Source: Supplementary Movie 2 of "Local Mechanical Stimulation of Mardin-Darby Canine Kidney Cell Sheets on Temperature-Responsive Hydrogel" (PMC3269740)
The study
The authors grow confluent MDCK (dog kidney epithelial) cell sheets across two bonded, collagen-coated hydrogels. One, PNIPAAm, swells when cooled from 37 °C to 32 °C and is the stimulation side; the other, PAAm, is meant as the non-stimulation side. They test how a sheet responds when only part of it is mechanically stimulated.

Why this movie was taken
It follows cells on the PAAm side near the border during the temperature decrease. According to the paper, the border lies at the left edge of the field. The live part is greyscale transmitted-light microscopy, one image every 30 s, played at 7 frames per second. Black outlines numbered 1 to 4 at the start mark the cells chosen for area measurement. The end shows the same cells fixed and immunostained: phosphorylated ERK1/2 in red, E-cadherin in green, with the numbers in white. No clock or scale bar is visible in the frames supplied.

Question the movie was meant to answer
Do cells on the PAAm side near the border change shape or area during cooling, and what is the phospho-ERK1/2 staining of those same cells afterwards?

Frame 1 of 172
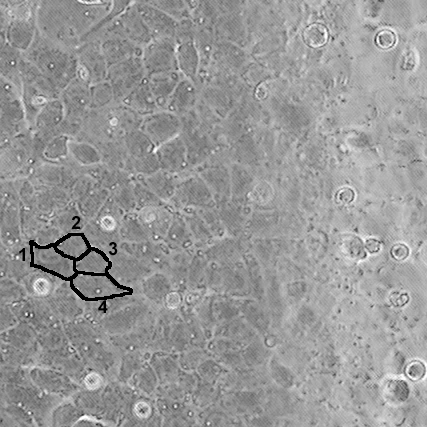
MDCK cells build a kidney-type epithelium, a single layer of polygonal cells joined by E-cadherin junctions that connect to each neighbour's actomyosin and anchored through integrins to the collagen on the gel. Because tension crosses these junctions, a pull on one group of cells can in principle reach others whose own substrate never moves. The experiment tests this: cooling makes the PNIPAAm gel beyond the left edge swell and deform the cells on it, while the cells filmed here sit on PAAm, which is meant to stay still. ERK1/2, a kinase that responds to stretch in other epithelia such as the bladder lining (PMC5112504), will be read out at the end by its phosphorylated form.

The sheet is close-fitting over most of the border side, with cell edges visible in transmitted light. The exception is a smooth area about two cell widths across at the upper border side, probably a hole that shows bare gel, though a very flat cell is possible. Cell areas vary widely, so each cell must be its own baseline; cells 1 to 4, a touching cluster near the border, provide that. Scattered round, refractile bodies are probably dead or extruded cells lying on the sheet, though some could be mitotic. Farther from the border the outlines fade, probably because the layer leaves the focal plane, so confluence there cannot be judged.

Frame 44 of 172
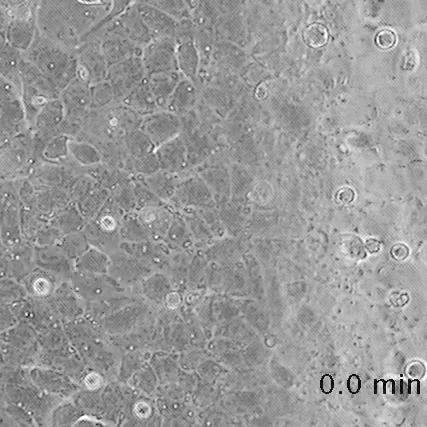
The epithelium has not changed, because no experimental time has passed: the clock reads 0.0 min, and every junction and rounded body sits where it did under the outlines. This is the resting state before any response to cooling, so a later shift should be judged against it.

With the outlines gone, cell 3 shows its own boundary, a bright, slightly scalloped rim against its neighbours. Its edges are probably thicker or steeper there, since transmitted light reports optical thickness and not junction protein or tension. The borders of cells 1, 2 and 4 are fainter, partly because video compression has smeared the area where the outlines were, so the apparent loss of detail is not junction loss.

MDCK sheets normally carry resting actomyosin tension, which this image cannot measure. Two routes could bring force here. A pull relayed from cell to cell through junctions should fade with distance from the border, whereas a deformation of the bonded PAAm itself should carry all cells on it, near and far.

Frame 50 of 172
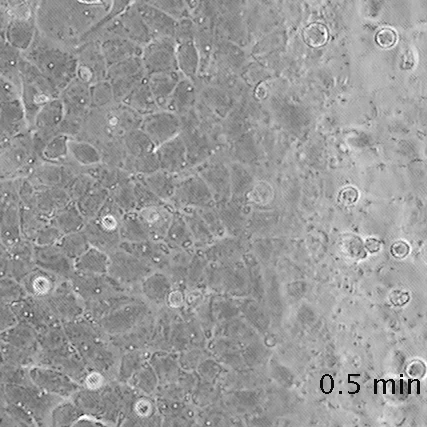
The epithelium is almost unchanged through the first half minute. Cell 3's scalloped rim and the junctions nearest the border keep their form. The spacing between cells along the axis running away from the border has grown by less than 0.1%, which is too little to read as a response on its own. A slow start is expected if the medium is still near 37 °C, since PNIPAAm must cool and then take up water before it can pull or push, though the image shows neither temperature nor swelling.

Several round, refractile bodies do move slightly, by unequal amounts, while the cells beneath them stay still. They are therefore probably loosely held dead or extruded cells nudged by the medium, perhaps by convection. Others barely move and may be attached; mitotic MDCK cells normally stay anchored to their neighbours, so those remain candidates.

Borders around cells 1, 2 and 4 are readable again as the compression smear clears, which supports the earlier view that their junctions were never lost.

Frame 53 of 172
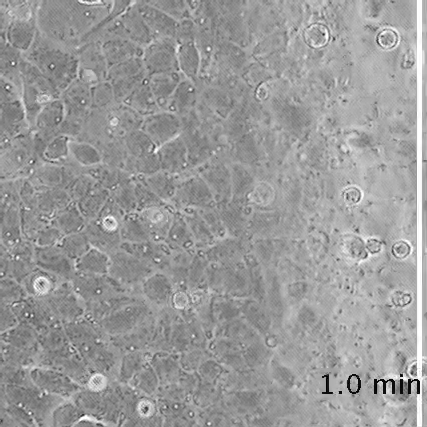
The sheet may be starting to stretch at one minute, by far too little for any single cell to look different. Cells farther from the border have moved away from it slightly more than cells near it, so the spacing perpendicular to the border is about 0.2% longer than at the start, while the spacing parallel to it is unchanged. A change of magnification would alter both directions, so a real one-directional deformation is the better reading. Most of the movement is a common shift away from the border, and the new white strip suggests the images were realigned, which can hide a bulk shift of the gel but cannot create a difference between near and far cells. Cell 3's scalloped outline, the paired cells nearer the border and all neighbour contacts are kept.

Several rounded bodies move farther than the cells below them, mostly away from the border. This common direction strengthens the idea of loose dead or extruded cells carried by slow flow in the medium, probably convection during cooling. Others move little more than the epithelium, so they are probably attached to it, and could be mitotic or dying cells still held by neighbours.

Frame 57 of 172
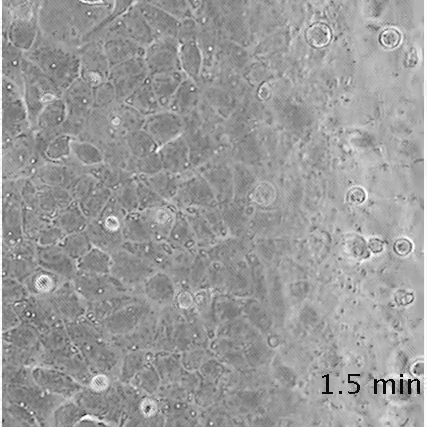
The epithelium is lengthening very slowly in one direction at 1.5 min. The whole field shifts away from the border, mostly through realignment since the image margin shifted too. Within that shift the far cells gain a little more than the near ones, so the spacing perpendicular to the border is now about 0.3% longer than at the start, with no change parallel to it. The extension adds up step by step, as a slow pull would and random alignment error would not. It is shared along the sheet instead of piling up in the cells next to the PNIPAAm, which suggests the gel under the cells is stretching; a pull relayed only through junctions should fade with distance. Cell 3 keeps its scalloped rim and neighbours keep their contacts, so no cell looks different by eye.

Some round bodies slide farther than the cells beneath them, again away from the border, including the two adjacent bodies in the lower middle of the sheet. They are probably unattached dead or extruded cells in a slow flow. Others keep pace with the epithelium, consistent with attachment, although this cannot separate mitotic cells from adherent dying ones.

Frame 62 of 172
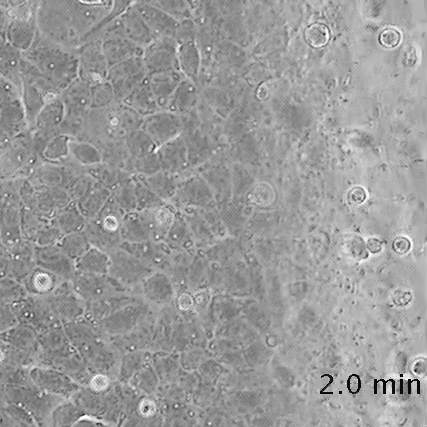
The epithelium keeps stretching slightly away from the border at 2.0 min. The field moves back toward the PNIPAAm as the white margin disappears, so the earlier common shift was mostly realignment, but near cells move back more than far ones. The spacing perpendicular to the border is now about 0.4% longer than at the start and the parallel spacing is unchanged. This survives a realignment in either direction, so it belongs to the tissue or its gel. Cell 3's scalloped rim and the pair nearer the border look the same by eye, because 0.4% of a cell width is far below what an outline shows. Whether ERK responds to so small a stretch cannot be judged here.

Against the sheet, the two bright bodies in the upper part near the border still slide away from it, and another enters from the border side. This fits loose dead or extruded cells in slow flow. Others keep pace with the epithelium; one far from the border changes its lobed appearance, perhaps a tethered dying cell rocking or shifting in focus.

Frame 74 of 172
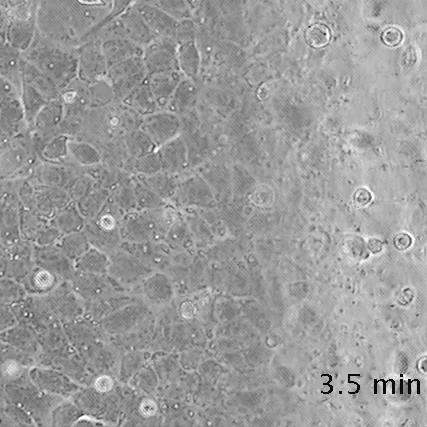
The epithelium is being drawn out steadily at 3.5 min. Cells near the border sit slightly closer to it and cells farther in slightly farther from it than at the start, so the sheet is about 0.9% longer perpendicular to the border and unchanged parallel to it. The extension has grown at roughly 0.3% per minute over the last minute and a half. Cell 3 keeps its scalloped rim and its neighbours, so the cells are stretching with their support without exchanging contacts. The brief sideways jump of the whole field around 2.5 min reversed, as realignment would.

The rounded cells on top move independently. One near the border slides well away from it across junctions that stay put, and another enters from that side and loses its ring-like look, probably rising out of focus. The bright body above cell 3 instead moves slightly toward the border, so a single steady flow is too simple: local convection, or rocking of partly tethered dead or extruded cells, fits better. The adjacent bodies in the lower middle shift and one looks crumpled, perhaps a dying cell turning.

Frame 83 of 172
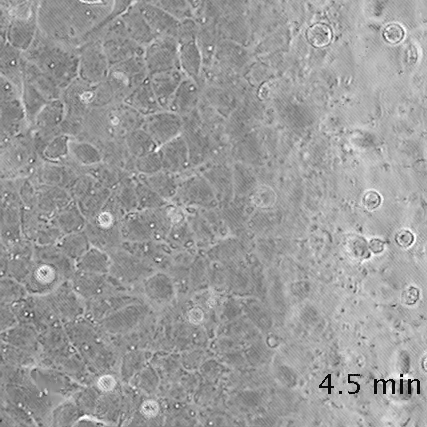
The epithelium continues to stretch at 4.5 min, now about 1.1% longer perpendicular to the border with nothing measurable parallel to it. The sheet far from the border, where only texture can be followed, stretches by the same amount as the sheet near it. That uniformity points to a stretching gel that carries all the cells, because a pull relayed through junctions should weaken with distance. Cell 3's scalloped rim and the pair nearer the border keep their form by eye.

The population on top moves far more. One round body at the lower border side crosses about a cell width in half a minute and becomes ring-like, then by 4.5 min is a larger, fainter ring about two cell widths farther from the border. A body that spreads and fades as it travels is probably a dead or extruded cell lifting out of focus in the flow; the smooth patch in its wake is compression residue, not a gap in the sheet. The bright body above cell 3 again creeps toward the border while others move away, supporting local flow. The body resting beside cell 1 also shifts against the junction below it, making a firmly anchored mitotic cell less likely there.

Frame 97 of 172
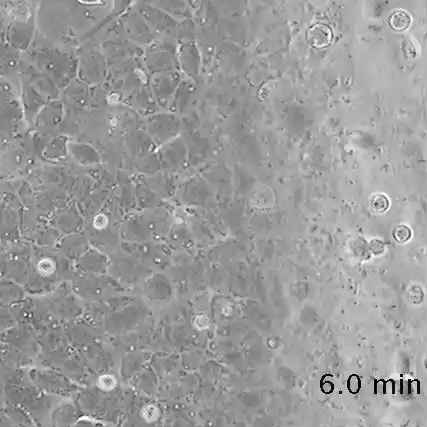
The epithelium is yielding in one direction, slowly and without losing contacts. At 6.0 min it is about 1.6% longer perpendicular to the border than at the start and at most 0.1% longer parallel to it. Cells and edges nearest the PNIPAAm sit a few hundredths of a cell width closer to it than at 4.5 min, and structures farther in have moved less, a gradient that realignment cannot produce. The stretch keeps its pace of about 0.3% per minute with no sign of levelling off. The smooth area at the upper border side lengthens with the sheet, so the gel itself probably stretches, pulled by its bond to the swelling PNIPAAm or by its own response to cooling. The softer borders when 6.0 min first appears are compression, not junction loss.

Two bodies near the upper border side cross steadily away from it over fixed cells, one by about a cell width, so they are probably loose dead or extruded cells. The body beside cell 1 now slides parallel to the border, further weakening a mitotic reading. A large body far from the border does not move against the sheet and is probably attached.

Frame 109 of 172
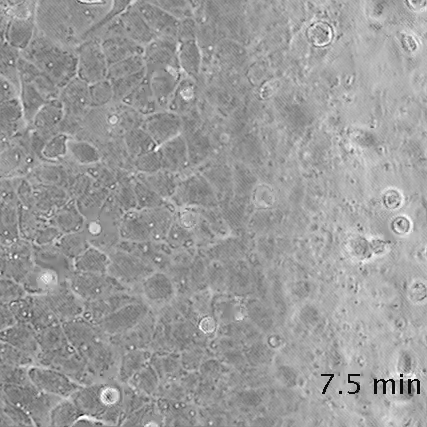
The epithelium has stretched further at 7.5 min, to about 2% longer perpendicular to the border and only about 0.2% longer parallel to it. The pull suggested by the near cells at 6.0 min has therefore grown, at an unchanged pace. Levelling of a tilted gel could lengthen the projected spacing too, but the blurred far side does not become sharper, so stretching of the gel remains the simpler reading. Cell 3 keeps its scalloped rim and the pair nearer the border its contact: a stretch this slow and even distorts every cell a little and none conspicuously.

The loose bodies above the sheet move much more. One near the upper border side crosses about two cell widths over fixed junctions, away from the border. The body beside cell 1 and one lower down slide parallel to the border in the last half minute, while others far from it drift the opposite way. These differing directions fit dead or extruded cells in circulating flow, perhaps thermal convection. The body beside cell 1 and the one above cell 3 also turn from ring-like to solid bright discs, and stay so once compression clears, so they have probably changed height and may be lifting off. The large, far body stays fixed, consistent with attachment.

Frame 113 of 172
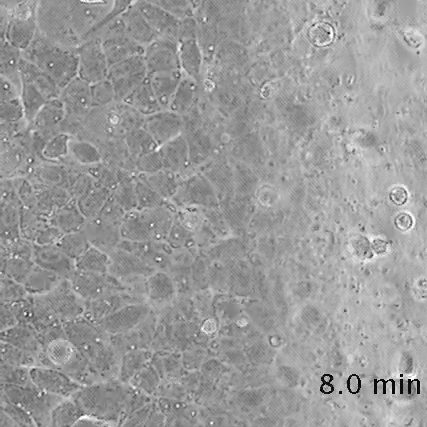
The epithelium keeps stretching at 8.0 min while loose bodies leave its surface. The whole field shifts away from the border, but the far cells shift about 0.3 px of the image more than the near ones, under a hundredth of a cell width, which brings the extension perpendicular to the border to about 2.2%. Such a step is invisible in any one cell and shows only because it adds to all the earlier ones. Cell 3, the pair near the border and the narrow cell keep their contacts.

Three bright bodies on the border side leave their places within half a minute, and a larger ring-like one appears between two of those places. It may be one of the three, carried along and out of focus, but its origin cannot be traced. Two of the three had already turned from rings to solid discs, the same change another body showed at 3.5 min before it became a large ring and then faded. That order fits cells rising through the focal plane as they detach. Where the bodies sat, cell edges continue. Such quick clearance without disrupting the sheet argues for unattached dead or extruded cells, not mitotic cells. Smooth patches left behind are compression residue.

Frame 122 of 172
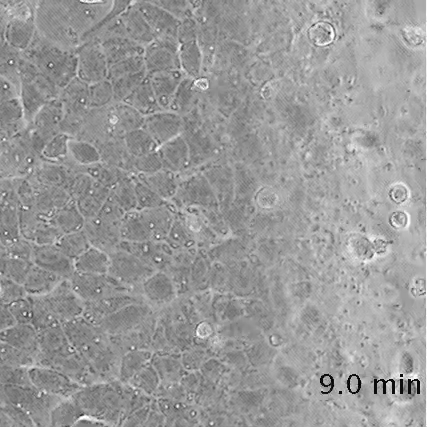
The epithelium is still lengthening at 9.0 min and is now about 2.5% longer perpendicular to the border, against about 0.3% parallel to it. The slight approach of the cell edges nearest the PNIPAAm is part of that stretch. With the pace unchanged since the first minutes, the process moving the sheet has not reached its end. Cell 3, the narrow cell and the bright junction farther in keep their form and neighbours, so the sheet accommodates the strain within cells and not by rearranging.

The large ring-like body near the border is gone by 8.5 min, and cell edges run intact where it sat, supporting a loose body above the sheet. A pale body in the lower part of the sheet drifts little at first, then moves most of a cell width toward the border in the last half minute. The body beside the narrow cell becomes angular, then also shifts toward the border, probably a dead or extruded cell turning. Such uneven motion suggests changing local flow, not traction by the epithelium.

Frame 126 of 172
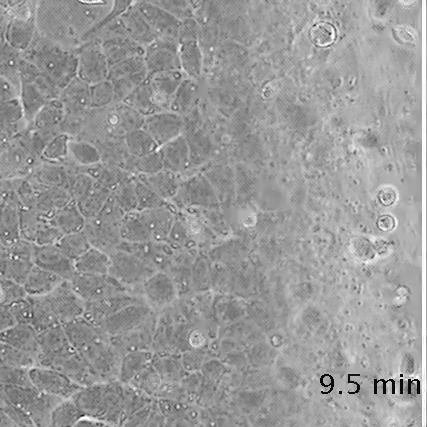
The epithelium reaches the end of the filmed cooling stretched but intact. At 9.5 min it is about 2.8% longer perpendicular to the border than at the start and 0.3% longer parallel to it, an area gain near 3% for the sheet. The patch holding cells 1 to 4 gains about 2.4%, with uncertain differences between the four. Cell 3 keeps its scalloped rim, and the pair nearer the border stays in contact. The common shift with the returning white margin is realignment. Because the far half stretches like the near half, and the smooth area probably without cells stretches too, the PAAm was probably not still: the cells were most likely stretched by their own gel, and a junctional relay is not needed to explain it.

Loose bodies now move mostly toward the border. Two neighbours far from it travel about a third of a cell width together, keeping their spacing. A pale ring-like body in mid-field leaves its place, and a smaller, brighter one appears about a cell width nearer the border, probably the same body. The body beside the narrow cell leaves, and a paler one appears more than a cell width nearer the border. The adjacent lumpy pair and the large round body far from the border stay with the sheet, so those are probably attached. This suggests reorganised flow in the medium.

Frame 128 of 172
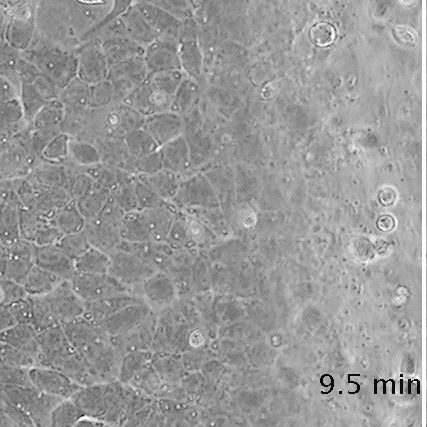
The epithelium has not changed, because no experimental time has passed: the clock still reads 9.5 min, and cell 3, the pair near the border and the bright junction farther in are exactly where they were. The same moment is simply drawn more sharply as compression residue clears, so this adds nothing for or against a force crossing the junctions.

The sharper view does help with the loose bodies. Where one of the two neighbours sat before drifting toward the border, fine texture and a faint cell edge now replace the smooth patch, so the sheet probably continues beneath and that body lay on top of it. The drifted body, and the paler one nearer the border, show grainy contents within a soft halo. That fits dead or extruded cells slightly above the plane of the epithelium, although focus alone cannot show whether they are dead.

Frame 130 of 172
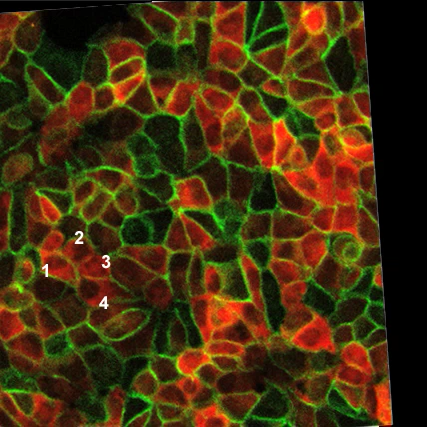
Active ERK now becomes visible, because the cells have been fixed and stained. Phospho-ERK1/2 varies strongly from cell to cell. Cells 1 to 4 all carry cytoplasmic signal above the field's median, higher than several dim neighbours but below the brightest tenth of the field. They had been stretched slightly during filming, by a few percent at most. The stretch was nearly even across the field while phospho-ERK is patchy and about 1.6 times higher (median) in the part far from the PNIPAAm than near it, so ERK activity does not follow the strain in any simple way. Stretch could still contribute, but so could cooling itself or the spreading ERK activity reported in confluent MDCK sheets (PMC10945702). There is no pre-cooling stain or control here to choose between them. In many bright cells the nucleus is darker than the cytoplasm.

E-cadherin outlines nearly every cell, including far from the border, where focus hid confluence. In the smooth area at the upper border side both markers are almost absent, which supports a hole in the sheet. Most loose bodies are gone, probably washed off.

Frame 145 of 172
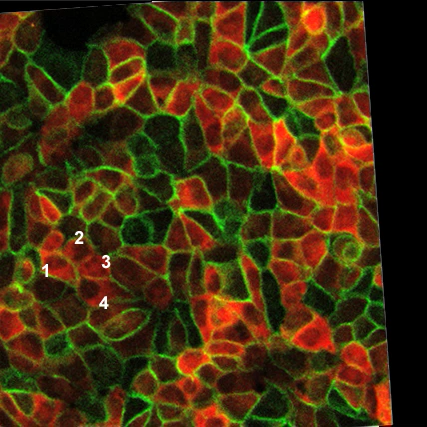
The epithelium has not changed, because these are fixed cells in a held image: every phospho-ERK1/2 patch and E-cadherin outline is the same as before. The stain therefore gives one endpoint per cell and cannot show when ERK was activated or whether the signal was rising or falling at fixation.

The held view does show how cell-specific the state is. Well away from the border, a narrow elongated cell with almost no phospho-ERK lies against strongly positive neighbours, with E-cadherin along much of their shared edges. Sharing a junction is thus not enough to equalise ERK activity, and these neighbours had also shared nearly the same stretch, so they must differ in sensitivity, in timing or in other inputs. Oscillating ERK activity, known from live imaging of epithelial sheets (PMC6387119), could produce this mosaic.

A rounded profile within nested E-cadherin rings, also far from the border, lies within about half a cell width of where the larger of the two adjacent lumpy bodies stayed with the sheet, and its outer ring is of similar size. It is probably that body, an attached, extruding or partly engulfed cell that survived fixation; the small positional mismatch leaves some doubt.

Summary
MDCK cells form a sheet whose E-cadherin junctions link neighbouring actomyosin networks, and here they sit on PAAm, which was meant to stay still while PNIPAAm beyond the border swells. The PAAm side did not stay still. From the first minutes to 9.5 min the sheet lengthened steadily, about 0.3% per minute, in one direction: perpendicular to the border, reaching about 2.8%, against about 0.3% parallel to it. No cell looks different by eye, and junctions, neighbours and cell 3's scalloped rim were kept. The stretch was alike near to and far from the border and included the smooth area that is probably a hole, so the gel itself was probably stretching under the cells. Common sideways jumps were realignment. Loose rounded bodies, probably dead or extruded cells, moved over the sheet in varying directions and some lifted out of focus, while a few stayed attached. After fixation, phospho-ERK1/2 was strongly mosaic: cells 1 to 4 were positive, some neighbours dim, and the brightest groups mostly far from the border.

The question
Answered for shape, partly for cause. Cells on the PAAm side did change, slightly: the sheet gained about 3% in area, the patch with cells 1 to 4 about 2.4%, almost all by lengthening perpendicular to the border (compare frames 48, 86, 112 and 129). Single-cell values are about 1 to 3% and uncertain. In the companion cooling movie, presumably on PNIPAAm, the sheet gains roughly 17% in 9 min in both directions and its hole enlarges, so the change here is small and differently shaped. Cells 1 to 4 stained for phospho-ERK1/2 afterwards, above the field's median but below its brightest tenth (frames 130 and 145). The movie does not show that stretch, cooling or transmitted force activated ERK: there is no stain before cooling, no unstimulated sheet and no ERK time course. Because the substrate itself probably stretched, positive cells here are not clean evidence for transmission through junctions.

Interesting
First, the supposedly still gel stretches in one direction without fading across the field. A pull on the PAAm through its bond with PNIPAAm is my first guess, its own response to cooling a second; levelling of a tilted surface is less likely because the far side does not sharpen. The extension is clear, the cause is not. Beads in a cell-free bonded gel, and in PAAm alone, imaged in depth during cooling, would decide.

Second, ERK activity changes abruptly between cells that share E-cadherin junctions and had nearly the same stretch, with nuclei often darker than cytoplasm. Confluent MDCK cells propagate ERK activity in waves (PMC10945702), so cells could have been fixed at different phases. A live ERK reporter before and during cooling, with nuclear counterstaining, would test this.

Third, the smooth area at the upper border side lacks both markers and does not close while filmed. It is probably a hole, giving nearby cells a free edge that could itself activate ERK; I am unsure of any effect. Actin and nuclear staining, and comparison with intact sheets, would help.

Fourth, nested E-cadherin rings far from the border lie where a lumpy attached body stayed put while others drifted, within about half a cell width. This could be an extruding or partly engulfed cell; confocal stacks with nuclear and cleaved-caspase staining would distinguish these.

